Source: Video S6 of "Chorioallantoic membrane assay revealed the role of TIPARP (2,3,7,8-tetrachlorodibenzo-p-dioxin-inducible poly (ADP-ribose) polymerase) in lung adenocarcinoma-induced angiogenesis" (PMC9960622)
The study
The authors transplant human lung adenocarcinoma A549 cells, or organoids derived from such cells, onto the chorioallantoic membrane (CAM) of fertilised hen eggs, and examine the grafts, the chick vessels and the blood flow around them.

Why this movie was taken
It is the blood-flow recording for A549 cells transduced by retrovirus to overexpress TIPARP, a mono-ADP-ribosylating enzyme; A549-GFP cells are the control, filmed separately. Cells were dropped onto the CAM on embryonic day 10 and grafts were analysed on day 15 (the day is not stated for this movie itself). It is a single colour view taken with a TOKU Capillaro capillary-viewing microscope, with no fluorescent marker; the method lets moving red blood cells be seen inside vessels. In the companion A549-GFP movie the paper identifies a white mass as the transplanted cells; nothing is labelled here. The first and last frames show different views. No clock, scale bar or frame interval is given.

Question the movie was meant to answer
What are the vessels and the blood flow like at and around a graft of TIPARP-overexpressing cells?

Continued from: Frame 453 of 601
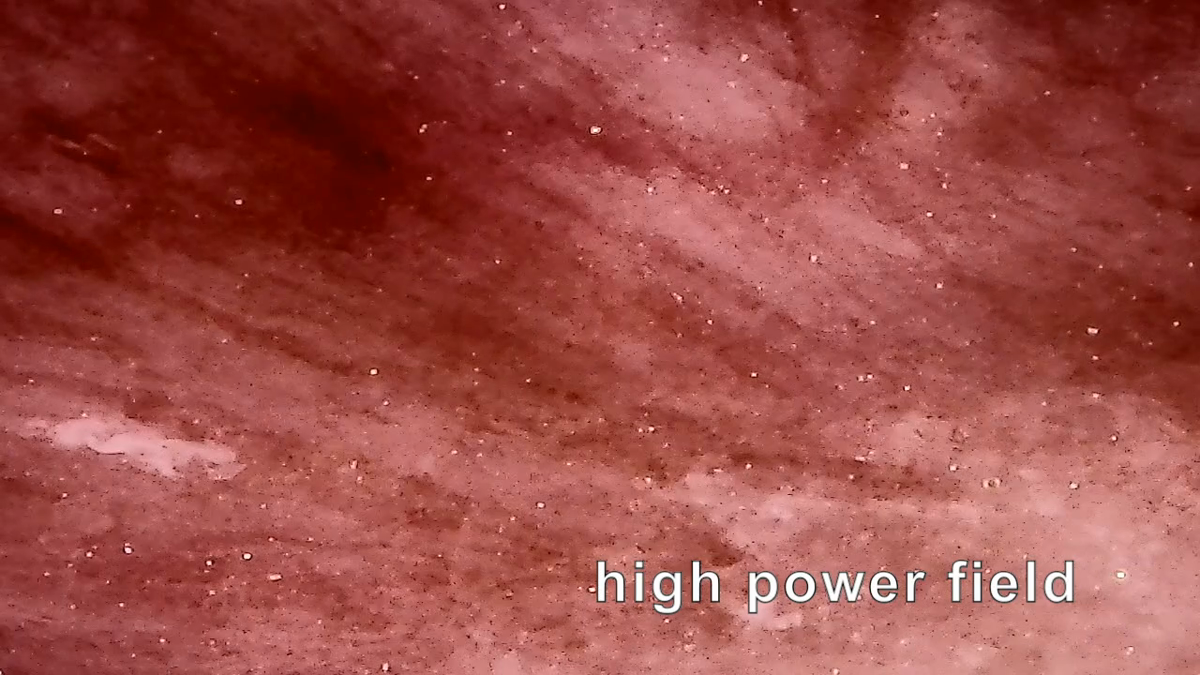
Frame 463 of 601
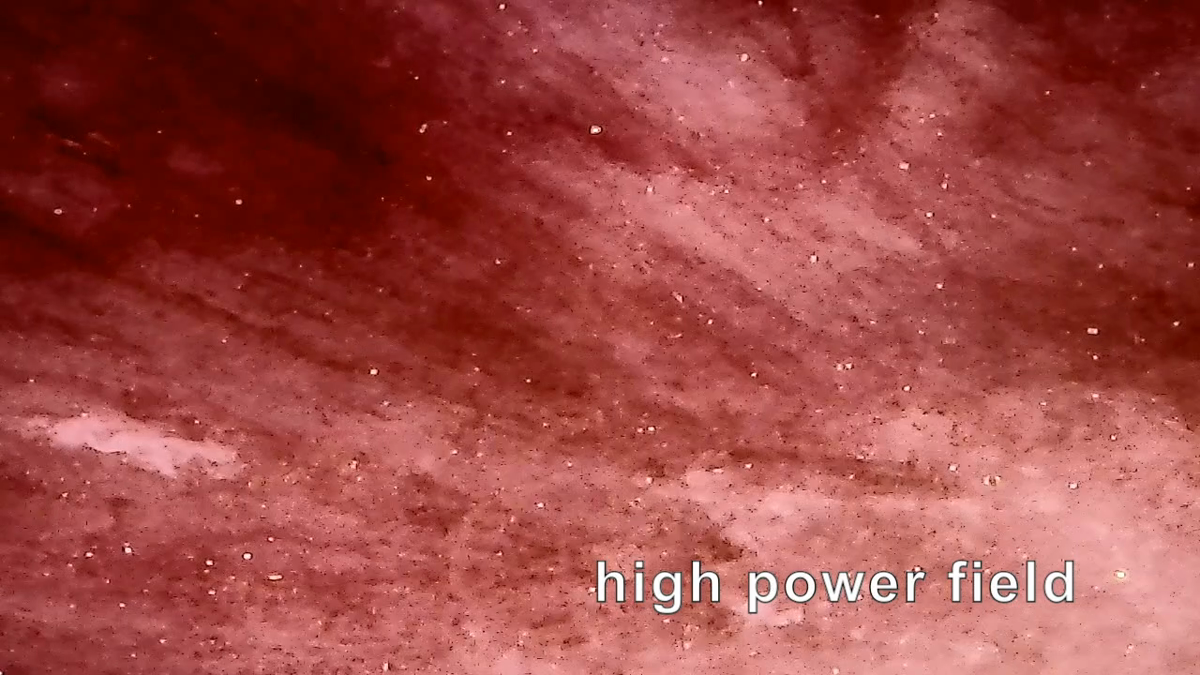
The deep blood-rich area darkens sharply partway through this short interval and begins to recover by its end, but this is probably not red cells filling its vessels. Extra haemoglobin should absorb more light where blood collects and leave bloodless tissue unchanged or slightly darker. Instead, the pale tissue on the far side of the field brightens as the dark area deepens, and the specks and pale patch keep their places, so a change in camera contrast or lighting fits better. That makes the same explanation more likely for the slower darkening I described in the last note, and I would not offer it as evidence of congestion or increased inflow.

The edge of the dark area looks steeper but does not advance over the neighbouring streaks, so there is still no sign of blood spreading. The streak along its border stands out more clearly on an unchanged course. Its red cells seem to keep moving in the same direction at about the same pace, although the interval is so short that the evidence is slight.

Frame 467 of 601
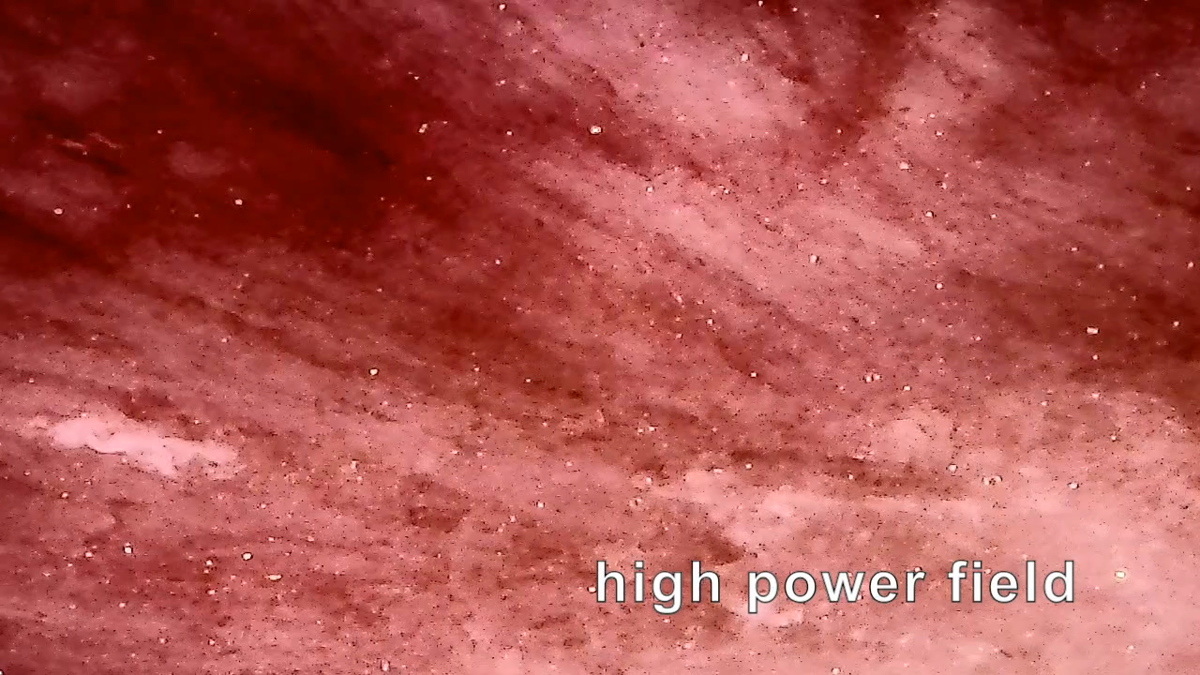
The deep blood-rich area lightens over these four frames, but the vessels there are probably not emptying. Less haemoglobin would lighten the blood-filled zones most. Here the streaked tissue and the paler tissue around it lighten along with the deep area, so an exposure or contrast change fits better. The reversal of the recent darkening also argues against a leak or settling blood.

A heartbeat could in principle fill and empty vessels this quickly, but it should change vessel width or darken vessels relative to their surroundings, and I see neither. The streaks, the forked bands and the dark line beside the small pale patch keep their courses. Four frames are too few to follow red cells along them, so this interval neither adds to nor weakens the evidence of flow seen earlier, and nothing here bears on TIPARP.

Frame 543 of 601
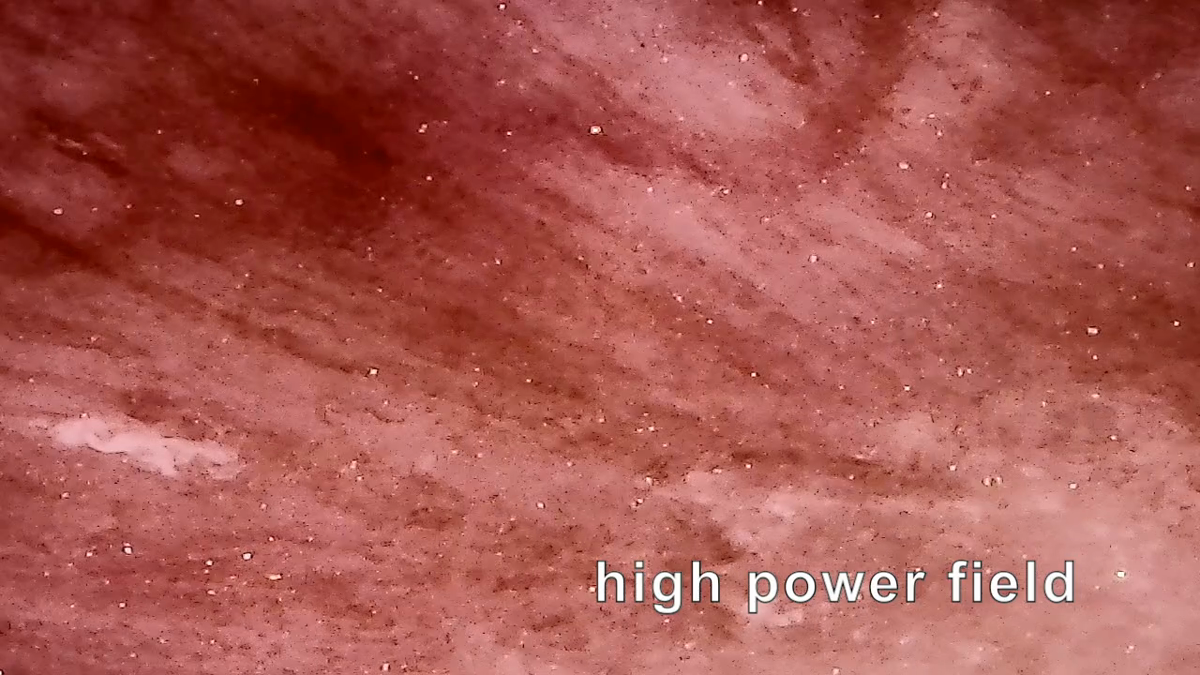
Blood continues to run through the near-parallel vessels at its earlier pace and in the same opposing directions. Along the streak bordering the deep dark area, red-cell clusters advance toward the middle of the field; in the vessel across the pale strip they do the same, and in the neighbour between them they go back. A fourth vessel, low in the pale tissue, also shows clear one-way flow. Flow thus came through the abrupt change in brightness unaltered, which confirms that the change was not circulatory.

The deep blood-rich area proves to be at least partly a set of oblique bands rather than one uniform pool of blood. As it lightens, early in the interval and then little more, a dark core and a separate band emerge with paler islands between them. The band lines up with the finer streak bordering the area, so a deeper vessel continuing into a shallower one is plausible, which weakens the leak interpretation. The darkest core is too dim to show whether its blood moves. The blood is probably not draining away: the palest tissue dims as the dark area lightens, so contrast is falling in both directions.

The source of these vessels and any influence of TIPARP remain unknown.

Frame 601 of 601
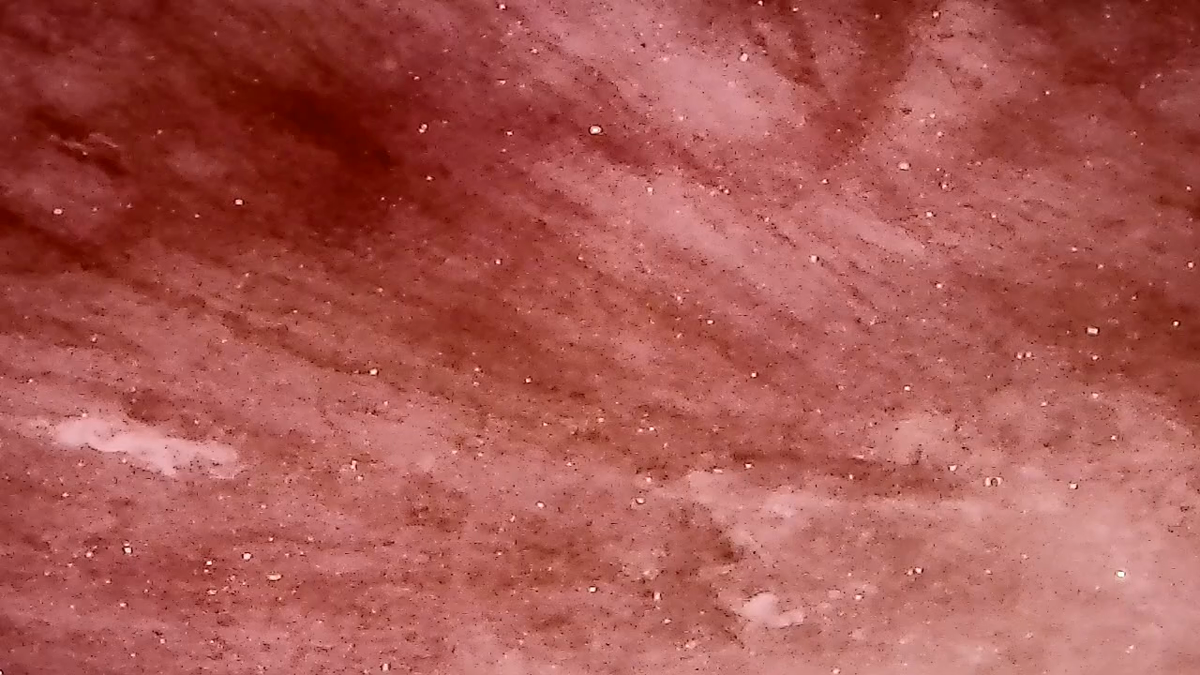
The vessels keep their arrangement to the end and still carry blood. Red cells continue along the same fixed courses, with neighbours still running in opposite directions, so the flow has been sustained throughout this view. The vessel across the pale strip keeps its pace. The streak bordering the deep dark area looks slower than before, which could be uneven local flow; no common slowing affects the vessels. The broader stream over the surface is slow but still moving, again independently of them.

The deep oblique band and the finer streak it lines up with stay on the same course. The deep area neither spreads nor drains, which fits vessels or a congested bed better than an active leak. The small pale patch now clear of the caption could be graft cells, matrix or thickened epithelium.

The movie therefore demonstrates perfused vessels in tissue filmed for this graft, but not blood entering the graft itself. Actual speeds need a scale and frame interval, and any TIPARP effect would need matched, replicated controls.

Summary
The chick heart pumps haemoglobin-rich red cells through the CAM's vessels and capillary plexus. A graft there first lives by diffusion and may recruit host vessels when short of oxygen.

In frames 1–299, blood-rich streaks and a few thin branching lines run roughly toward a pale mass that is probably the graft. Their layout is fixed, and a compact dark patch keeps its outline. Fine dark features stream toward the patch and graft throughout, slowing near the patch to about half or less. They are probably red cells mixed with particles in surface fluid, because a few bright flecks drift too. Tissue lightens across the field around frames 203–209, probably through camera exposure.

By frame 301 the recording has cut to a view captioned as high power, with no shared landmark I could identify. Red-cell clusters run along narrow oblique vessels until frame 601, with near-parallel neighbours flowing in opposite directions. Flow survives an abrupt change of brightness (453–469), which is therefore probably optical. A broader, slower stream crosses the streaks, carries bright specks and slows independently, so it is probably largely surface fluid. Nothing visibly grows, bleeds or contracts.

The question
The movie answers this in part. Vessels near the presumed graft form fixed, roughly converging streaks (frames 1–299), and the later view has near-parallel vessels and a forked band (frames 301–601). Blood flow is demonstrated in several of the high-power vessels: clusters move one way along each, about a vessel width or slightly less every two frames, sustained throughout. Around the low-power mass there is directed movement, but blood cannot be separated from surface fluid, and opaque tissue hides whether any vessel enters the graft.

There is no sign of spreading haemorrhage, within a short recording. The companion A549-GFP movie also shows vessels radiating around the graft region and directed motion, so neither feature is peculiar to TIPARP overexpression. Without scale, frame interval, matched fields and replicates, nothing here shows whether TIPARP increased, reduced or left unchanged vessels or perfusion.

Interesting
1. Near-parallel vessels carry blood in opposite directions (frames 301–601). They could be arterioles and venules interlaced as in normal CAM (PMC6303259), or loops of one tortuous bed. I am confident of the opposed directions, not of vessel identity. Oxygen-saturation imaging or tracing each vessel back to its parent would decide.

2. A slow stream loses speed while the high-power vessels largely hold theirs (clearest in frames 301–453). Surface fluid is the likelier carrier, slow plexus flow the alternative. Confidence is moderate. Intravascular dye and separately coloured surface beads would separate them.

3. A compact dark patch beside the mass has a stable outline (frames 1–299). It could be a clot, old leak, congested bed or simply less covered membrane. I am sure of its stability, not its nature. Circulating fluorescent dextran would distinguish perfused from static blood; sections could show red cells outside vessels.

